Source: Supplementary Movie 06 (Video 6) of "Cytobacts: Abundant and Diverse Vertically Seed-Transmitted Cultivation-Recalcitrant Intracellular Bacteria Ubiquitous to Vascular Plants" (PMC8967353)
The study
The authors survey about 100 genera of field-grown plants by live bright-field microscopy, asking whether healthy shoot cells contain bacteria, alongside culture plating and sequencing of selected tissues.

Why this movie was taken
It is one of the example movies from the plant survey. If the match is right, the plant is pepper (Capsicum annuum), petiole or stem; which of the two is not stated. Surface-sterilized tender tissue was cut free-hand into sections of about 30-50 µm, rinsed and mounted in filtered sterile water or very dilute safranin; which was used here is not stated. There is no fluorescent marker, so colours are those of transmitted light, with any stain. Single panel, 100x oil objective (1000x overall), no scale bar. The printed clock runs from 00:00:00 to 00:00:20, apparently 20 s.

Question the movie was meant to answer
Are small particles visible in the cells of this tissue, where are they, and do they move?

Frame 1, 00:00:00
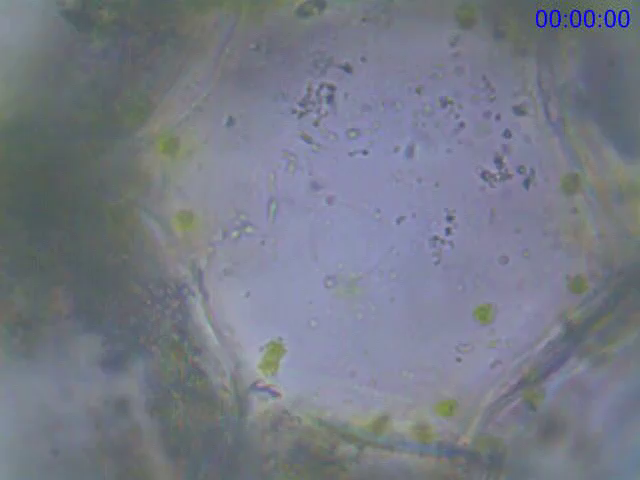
The system is probably a ground-parenchyma cell of pepper petiole or stem, a thin-walled, polygonal cell that stores water and solutes. In an intact cell of this kind, a large vacuole presses a thin layer of cytoplasm against the wall; actin and myosin carry organelles through that layer and along strands crossing the vacuole. Here several chloroplasts, recognizable by their own chlorophyll, sit near the walls as expected, while a few others lie further in, probably in cytoplasm above or below the vacuole. A faint round outline near the middle, nearly four chloroplasts wide, could be the nucleus or a vesicle.

Much smaller particles, about 1-2 µm if the chloroplasts are about 5 µm, lie singly, in short rows and in loose clusters, mostly in the half of the cell away from the best-focused chloroplasts. They could be bacteria, mitochondria, small plastids, lipid droplets or the calcium oxalate crystal sand known from Solanaceae; shape alone cannot decide. By the same scale the cell is wider than the section is thick, so the razor may have opened it, and particles could have spilled or entered. The movie will test whether they stream together, jiggle by Brownian motion, swim independently or stay fixed; one frame shows only where they are.

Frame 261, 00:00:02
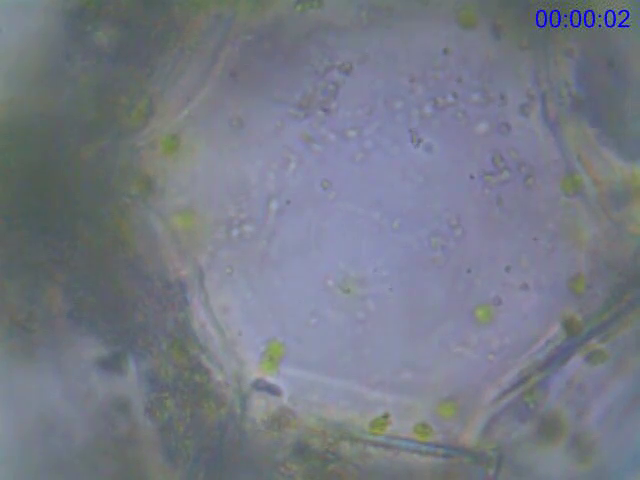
The cell shows no bulk streaming in these two seconds. Its chloroplasts and main particle clusters keep their places, although streaming at the 0.6-3 µm per second measured for organelles and endomembranes in Nicotiana (PMC4591342) would usually have shifted small organelles visibly. The clusters are probably held in thin cytoplasm or stuck to a wall face. Not every neighbour is held: within the first second, before focus changes, single bodies scattered beside the clusters partly rearrange while the clusters hardly alter. The later fading of the clusters from dark to pale is a focus change: they blur where they lie while chloroplasts along one wall sharpen, so the particles occupy more than one depth.

A few loose particles clearly move. An elongated one in the particle-rich half turns and shifts by roughly its own length while nearby clusters stay put, and a short pair tilts before blurring. Turning without steady progress fits Brownian motion in watery vacuolar sap or in mounting water, although weak swimming remains possible. Small dark dots now visible elsewhere may have come into focus rather than arrived. None of this yet separates bacteria from organelles or crystals, or shows whether the cell is intact.

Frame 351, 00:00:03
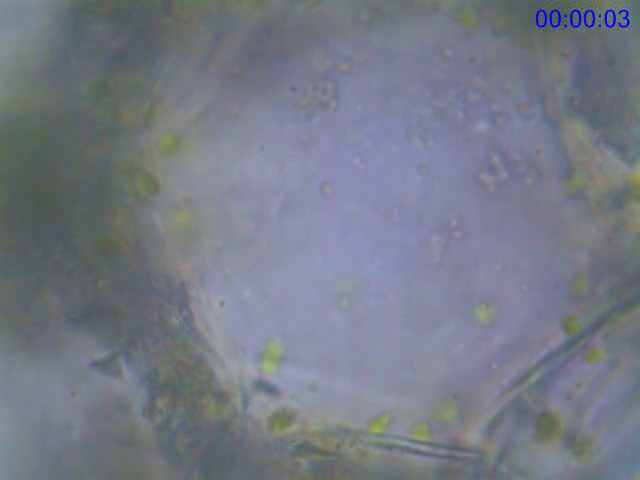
The cell still shows no streaming, and its particles behave as two populations. The grouped ones look held: the main clusters keep their places and layout within about a second, even as they turn from dark to pale with another focus shift. They could be attached to a wall or held in a cytoplasmic layer.

The free ones move individually. One dark particle shifts back and forth beside a stationary chloroplast, perhaps loosely held there, while a dot near a side wall hovers within a fraction of a chloroplast's width. Both fit Brownian motion in fluid. Another dot does more: first seen beside the elongated particle, it can be followed without a break as it leaves by slightly more than a chloroplast's diameter in about half a second, nearly straight and with only a short pause. The elongated body it left turns but stays. This is several times the distance expected for diffusion of a 1 µm body, so weak swimming or a local drift is a real possibility, although one run among many particles cannot decide.

Other dots vanish or appear elsewhere, probably by changing depth relative to focus. Mobility alone still does not identify them as bacteria.

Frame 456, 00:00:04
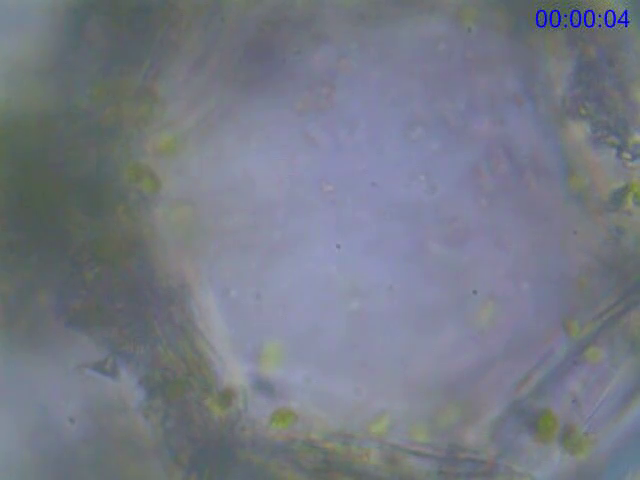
The cell's grouped and free particles probably occupy different depths. As focus shifts, the main clusters and the chloroplasts along the near wall blur without leaving their places, while chloroplasts in the adjoining cell sharpen. This supports clusters held in peripheral cytoplasm or on a wall face, still with no sign of streaming. At the new depth, separate dark dots lie scattered across the cell's interior, so particles are not confined to the cluster-rich half. Most probably came into focus rather than arrived.

One dot beside an inner chloroplast moves toward it by about half a chloroplast's diameter in roughly a third of a second, while the chloroplast stays put. That is a fairly large step for Brownian motion but does not rule it out; slight flow or weak swimming could also contribute. A similar dot shifts in the pale area outside this cell. If that is open mounting water, loose particles may have been released or carried in by sectioning, so their place inside the cell outline does not prove they were there in life.

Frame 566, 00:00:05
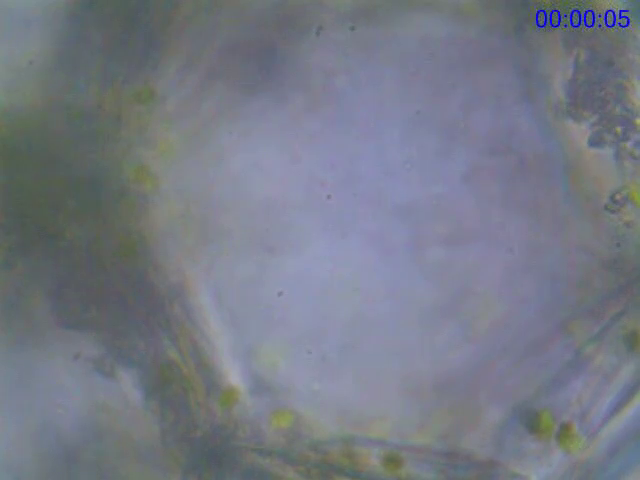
The cell's free particles are scattered through much of its depth. As focus leaves the main clusters and inner chloroplasts, which fade out, other chloroplasts sharpen along the walls and separate dark dots appear across the interior. That fits a watery space, vacuolar sap or mounting water if the cell was cut, with particles suspended in it. There is still no streaming.

The dots do not move alike. One near the inner end of a side wall advances by probably two-thirds to four-fifths of a chloroplast's diameter in about half a second, but in uneven steps that include a turn back near the start. The distance is larger than expected for diffusion of a 1 µm body; the unevenness is what diffusion gives. A dot nearer the middle of the cell shifts by about half a chloroplast's diameter in another direction, and two near the far wall barely move. Flow carrying everything together is therefore unlikely. Weak swimming by a bacterium or local drift at another depth is possible, and so is a smaller particle diffusing faster.

Beyond the opposite wall, larger refractile grains have sharpened; they could be starch, crystals or debris.

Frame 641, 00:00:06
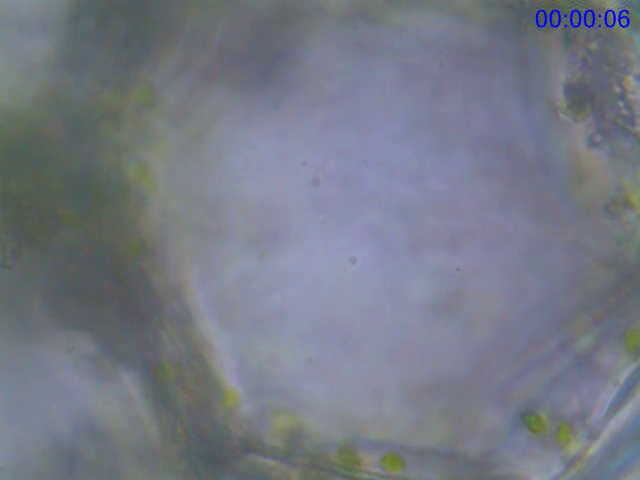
The cell's free particles wander rather than run, which fits Brownian motion in a watery space better than directed swimming. The dot near the side wall that had advanced so far edges slightly back over about a fifth of a second and then fades from view, so the case for swimming weakens. As focus moves through the cell, other dots become visible in its interior. One travels about half a chloroplast's diameter one way and then turns back past its start. In a close pair, the two dots drift by different amounts and in different directions, which argues against flow carrying both.

Outside the cell, a particle at the edge of the neighbouring pale space also drifts by about half a chloroplast's diameter, so such motion is not confined to this cell.

Wall-side chloroplasts sharpen or blur roughly in place, still without streaming. Beyond the opposite wall, the grain mass now resolves finer granules. Crystal sand is possible, but polarized light would be needed to test that.

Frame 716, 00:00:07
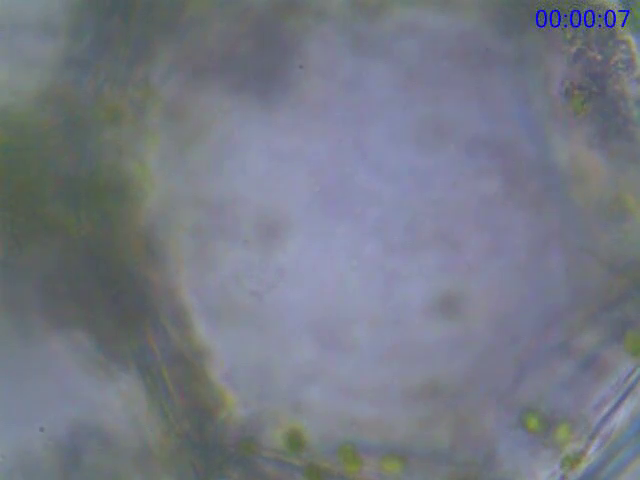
The cell's free particles keep wandering close to where they are, which adds weight to Brownian motion in a watery space and gives no new support for swimming. Two dots in the cell's middle move by about a third to a half of a chloroplast's diameter, partly doubling back, then turn pale and fade as focus leaves them. Another dot appears near the far wall, probably by coming into focus, and barely moves. In the pale space outside, a dot shifts by roughly a third to half of a chloroplast's diameter, so loose particles again behave alike on both sides of the wall.

Focus is now travelling through the cell's depth. Blurred dark bodies the size of chloroplasts begin to show in the interior, at places where the particle-rich layer seen at the start had none, so another layer probably lies at this end of the focus range. Different wall-side chloroplasts sharpen in place, with no streaming. A faint, curved line of material also emerges inside the cell; it could be a membrane, a cytoplasmic strand, a row of particles or debris.

Part of the dark lump beyond the opposite wall now looks like a chloroplast among the granules. That mass may therefore be mixed cell contents, intact or spilled, rather than crystals alone.

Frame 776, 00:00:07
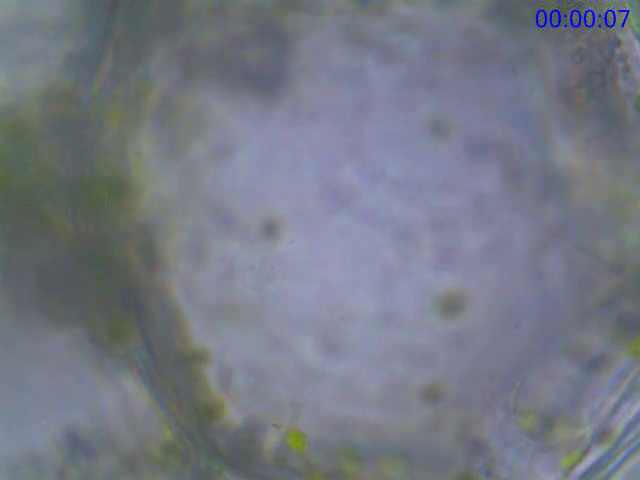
The cell now reveals a second set of inner chloroplasts. Three of them sharpen within its outline at places where the particle-rich layer of the opening had none, so focus has not come back to that layer. It has probably crossed the vacuolar space and is nearing the cytoplasm on the opposite face of the cell. These chloroplasts hold their places as they sharpen, with no streaming.

The free particles keep hovering, which again fits Brownian motion in a watery space. A dot beside one of these chloroplasts wanders by about a third of its diameter and comes back close to where it began. Another near the far wall barely moves after coming into view. Other dots appear for a few tenths of a second and fade in place, probably by crossing the focal plane.

The curved line I noted last time now looks like part of a round outline about two chloroplasts wide. It lies at a different place and depth from the larger outline near the middle in the first frame. It could be a vesicle or a membrane bleb; a nucleus is also possible for either. A dot briefly sharpens within it in projection, but it may lie above or below, so this does not show a particle enclosed there.

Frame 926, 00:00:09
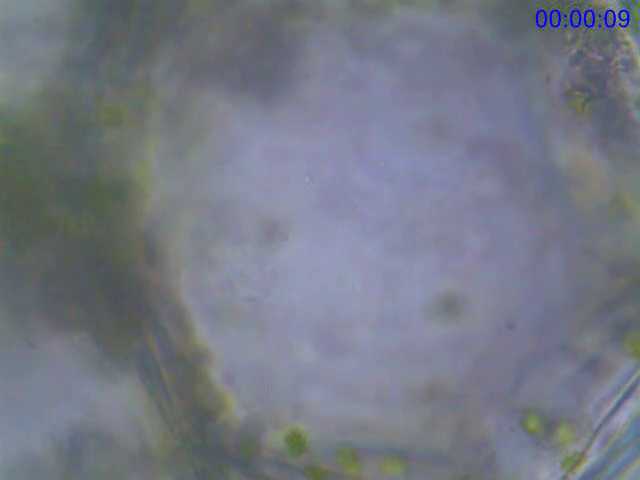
The cell carries a second layer of small particles, probably in the cytoplasm lining the face opposite the first. For about half a second dozens of particles sharpen across much of the cell's width, densest around the middle, together with the second set of chloroplasts; then all fade together. Neither the particles nor these chloroplasts match the layout of the opening layer. Two populated sheets with a clear space between them, where only separate dots were seen, is what a vacuole lined by cytoplasm on both faces should look like. It makes a cell laid wide open less likely, although films stuck to wall faces, or the wall layer of a neighbouring cell, would look similar.

While sharp, most particles keep their spacing for a few tenths of a second, with no sign of streaming. Held mitochondria, small plastids or attached bacteria would all fit. A fine line running inward from the side wall could be a cytoplasmic strand or a membrane fold.

As focus moves back into the clear space, a dot near the far wall shifts by only about a quarter of a chloroplast's diameter, consistent with Brownian motion. A chloroplast is again clear among the granules beyond the wall, supporting mixed cell contents there.

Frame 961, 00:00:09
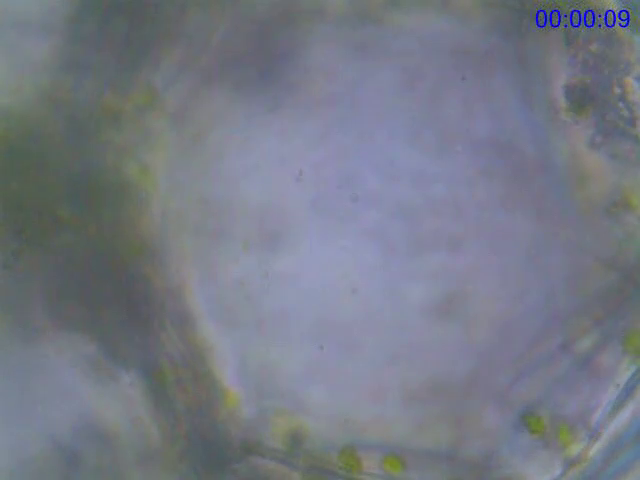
The cell's interior particles lie at slightly different depths, apart from the inner chloroplasts of the second layer, and none is swimming detectably here. As focus leaves one of those chloroplasts, which blurs in place, small dots darken in turn across the middle of the cell, then pale or fade; one that first looked bright later turns dark. That reversal is what a small refractile body does on crossing focus, so the change in shade says nothing about pigment or stain uptake.

Over about a third of a second, three of these dots stay within about a quarter to a third of a chloroplast's diameter, each shifting slightly on its own. A micrometre-sized body in water should diffuse only about that far or a little less, so they are probably free and jiggling, though loose attachment is not excluded. One looks elongated or paired by the end, which could be a rod, two particles or blur.

A dot in the pale space outside makes a similarly small shift. Streaming remains absent.

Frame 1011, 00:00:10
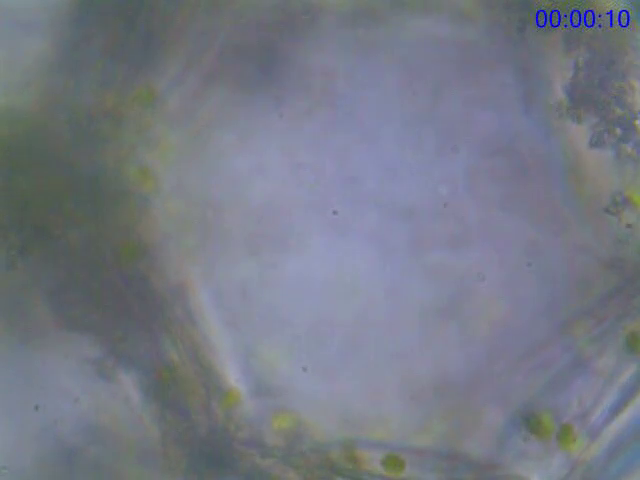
The cell's free particles keep making small, independent movements, with no streaming or shared drift. Two dots in the half nearer the far walls are the most telling. One jumps by a little under half a chloroplast's diameter in about a tenth of a second, then nearly stops and turns from a dark point into a pale ring as focus leaves it. Its neighbour shifts much less in that time, so flow carrying both is unlikely. That step is large for Brownian motion of a 1 µm body; the particle may be smaller, or a brief burst of swimming is possible, but one step with no sustained run cannot show swimming.

The neighbour then fades, and a faint dot appears almost a chloroplast's diameter away; this is as likely a second particle coming into focus as a fast move.

Another dot, toward the granular mass, stays almost fixed for about a third of a second before paling in place, so it is either loosely held or diffusing very little. Wall-side chloroplasts change only in sharpness, which fits anchorage in peripheral cytoplasm.

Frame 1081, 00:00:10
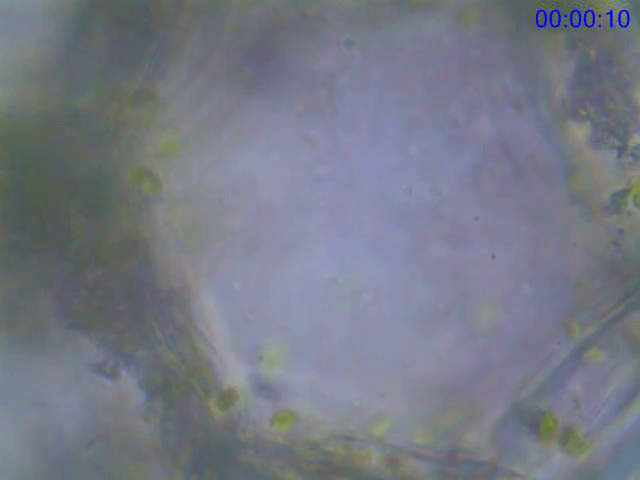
The cell's particles again lie at several depths, and those that can be followed barely move. As focus shifts, the dot near the middle pales and fades in place, while others appear across the interior. One near the far end wall turns from pale to dark within a fraction of a chloroplast's diameter of where it began. Another, more central, goes from dark to a pale ring almost in place. For less than a second, this fits either loose attachment or weak Brownian motion, and neither dot shows a swimming run. Two sharp dark dots appear late toward the granule-side wall; without a visible path, they more likely came into focus than travelled there.

Outside the cell, a dot wanders back and forth by a similarly small amount before fading, so the motion is still not special to the cell interior. Chloroplasts along the side wall sharpen while one in the basal wall layer blurs, all roughly in place. The cytoplasm holding them is therefore still not streaming visibly, but that alone cannot show whether the cell is alive.

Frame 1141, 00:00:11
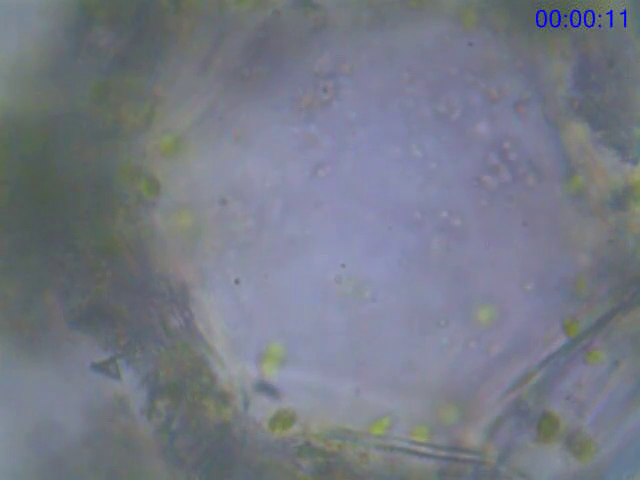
The cell's grouped particles are probably anchored, because they reappear as groups as focus returns to their layer. Over about a second they sharpen together, densest in the half toward the granular mass where they first stood out, and keep their layout while visible. Freely diffusing particles would be expected to lose such grouping over several seconds. The inner chloroplasts sharpen in place alongside them, which again supports a shared layer of peripheral cytoplasm, though a film stuck to a cut surface would look similar. There is still no streaming.

Separate particles barely move. A dot near the side wall and a pale one near the opposite wall each stay within a small fraction of a chloroplast's diameter, and another turns from pale to dark almost in place. The two dark dots on the granule-side half become pale and fade with only slight shifts. A dark dot beside the central faint outline seems to jump late, but a fainter one remains at the old spot, so a second particle probably came into focus.

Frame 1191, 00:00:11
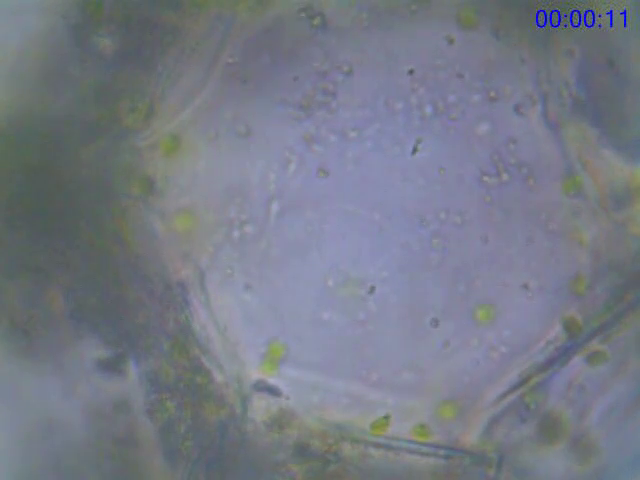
The cell's free particles still move independently, now at the edge of the layer where the grouped ones sit. Two neighbouring dots between the middle and the granule-side wall show this. One creeps toward the base of the cell by roughly two-thirds of a chloroplast's diameter over a few tenths of a second, while the other hovers. Flow carrying both is therefore unlikely. Brownian motion or weak swimming could explain the drifter, but one short path cannot decide. A dot beside an inner chloroplast shifts slightly, then stays nearly put as it turns from pale to dark to ringed.

As focus returns to the clusters, they reappear with their layout kept, along with a row of particles near the opposite side wall. This again suggests attachment or thin peripheral cytoplasm, and there is still no streaming. A dark, elongated body sharpens in the far half almost in place. It could be a rod-shaped bacterium, two touching particles or a long mitochondrion; a rod shape alone does not identify it.

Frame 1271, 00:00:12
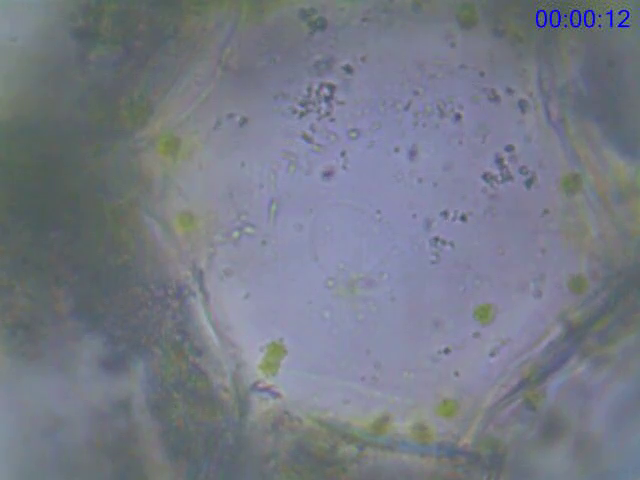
The cell's grouped particles are mostly held, since focus returns to their layer and the same clusters re-form in place with their spacing kept, going from pale to dark within about a second. The inner chloroplasts of the opening layer sharpen with them while the basal-wall ones blur. This fits thin cytoplasm or attachment to a wall face, still without streaming. One small group differs: between a main cluster and an inner chloroplast, two bodies now lie crosswise where two stood upright at the start, so they turned or were exchanged while out of focus. Each clustered body is roughly a third of a chloroplast wide, a size that suits bacteria, mitochondria, small plastids or crystals.

The elongated body in the far half turns slightly, then blurs almost where it was, with no swimming run. A dot or pair near the granule-poor side wall creeps by up to half a chloroplast's diameter, which Brownian motion can explain.

The central round outline seen in the first frame is clear again and spans three to four chloroplasts. What looks like a blurred chloroplast, with small particles around it, lies at its edge. A nucleus remains plausible, but no nucleolus is visible, so a vesicle or membrane bleb is still possible.

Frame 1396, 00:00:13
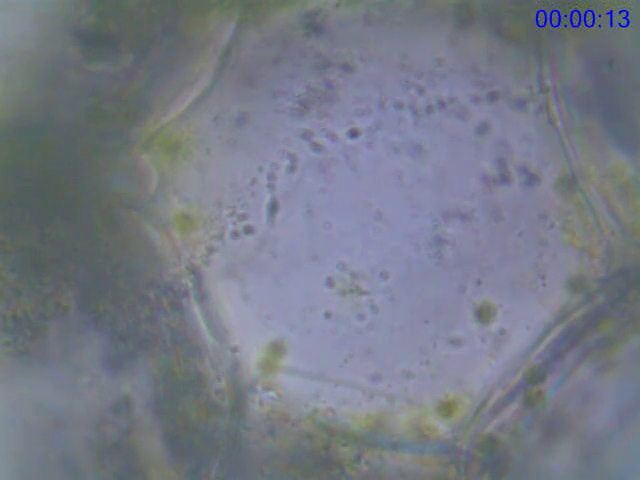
The cell's held particles on this face appear to follow a curved or folded surface rather than a flat sheet. As focus moves on past the main clusters, away from the cell's interior, the clusters blur in place while a long arc of particles sharpens from beside one side wall across toward the opposite wall. Peripheral cytoplasm draped over a bulging vacuole could give this pattern; so could a cytoplasmic strand or a buckled wall face. The arc's particles go from pale to dark at fixed positions, including a spindle-shaped body in its row, so this is refocusing, not assembly or streaming.

Near the middle, the round outline fades and several dots darken around the greenish patch. That patch now looks irregular and granular, so my "blurred chloroplast" there may be a cluster or a damaged plastid.

The free particles still show no swimming run. A dot near the granule-poor side wall hovers within about a third of a chloroplast's diameter, fitting Brownian motion, and one beside an inner chloroplast barely moves once visible.

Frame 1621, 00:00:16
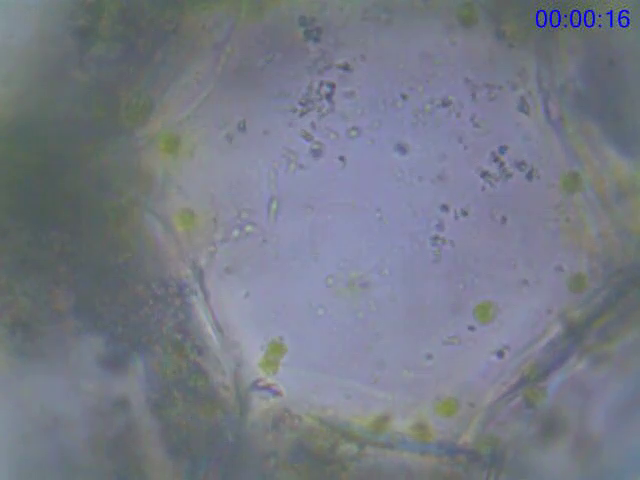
The cell's clustered and arc-forming particles are held at different depths, and both keep their layout through a full excursion of focus. For about two seconds focus leaves them and the inner chloroplasts, which all blur in place. It then returns past the arc, whose particles, including the spindle-shaped body, turn pale where they lay dark, while the clusters sharpen into tight groups of separate dark bodies. This supports the curved-surface picture, with particles embedded in thin cytoplasm or stuck to a wall face. Over three seconds neither streaming nor dispersal of the clusters appears. A small bacterial colony, aggregated organelles and crystals all remain possible.

Even a single dot beside an inner chloroplast behaves as if held. It blurs with the rest and comes back within about a tenth of a chloroplast's diameter of where it lay two seconds before, whereas a free 1 µm body should have diffused about four times as far. The small bodies around the greenish patch likewise return to the same places. No particle makes a swimming run while it can be followed; the different dots visible near the chloroplast at the end are at the new depth.

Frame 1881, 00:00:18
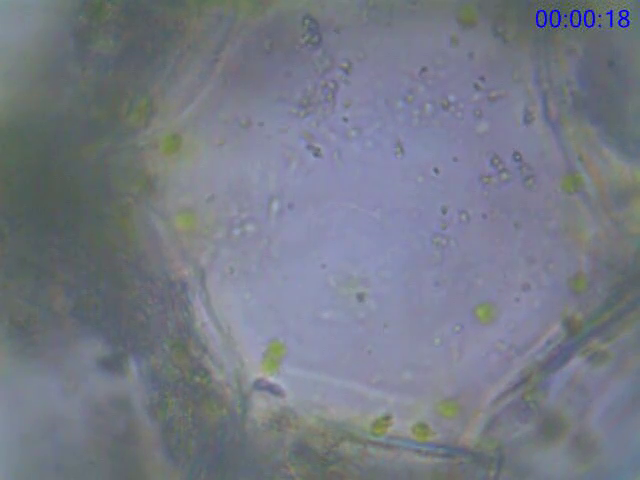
The cell's main clusters are probably anchored, since they pass through another focus cycle without rearranging. Over about a second they blur to pale spots, then sharpen again with the same spacing. A small group between a main cluster and an inner chloroplast likewise goes from dark to pale to dark at nearly the same place. The inner chloroplasts also stay put, so streaming remains absent, although immobile cytoplasm could be living, injured or dead.

A free dot beside an inner chloroplast is the exception. It moves away by about two-thirds of a chloroplast's diameter in some seven-tenths of a second, then turns nearly at right angles and goes about as far again before it is lost as focus returns to the clusters. A second dot below the same chloroplast is a different particle: both are visible together, and it stays within about a quarter of a diameter. The first path is longer than I would expect from diffusion of a 1 µm body, but the sharp turn is not a straight run; a smaller particle or weak swimming could explain it. Another dot, beside the greenish patch, wanders within roughly two-thirds of a diameter over two and a half seconds, so strong shared flow is unlikely. Neither behaviour establishes that the particles are bacteria.

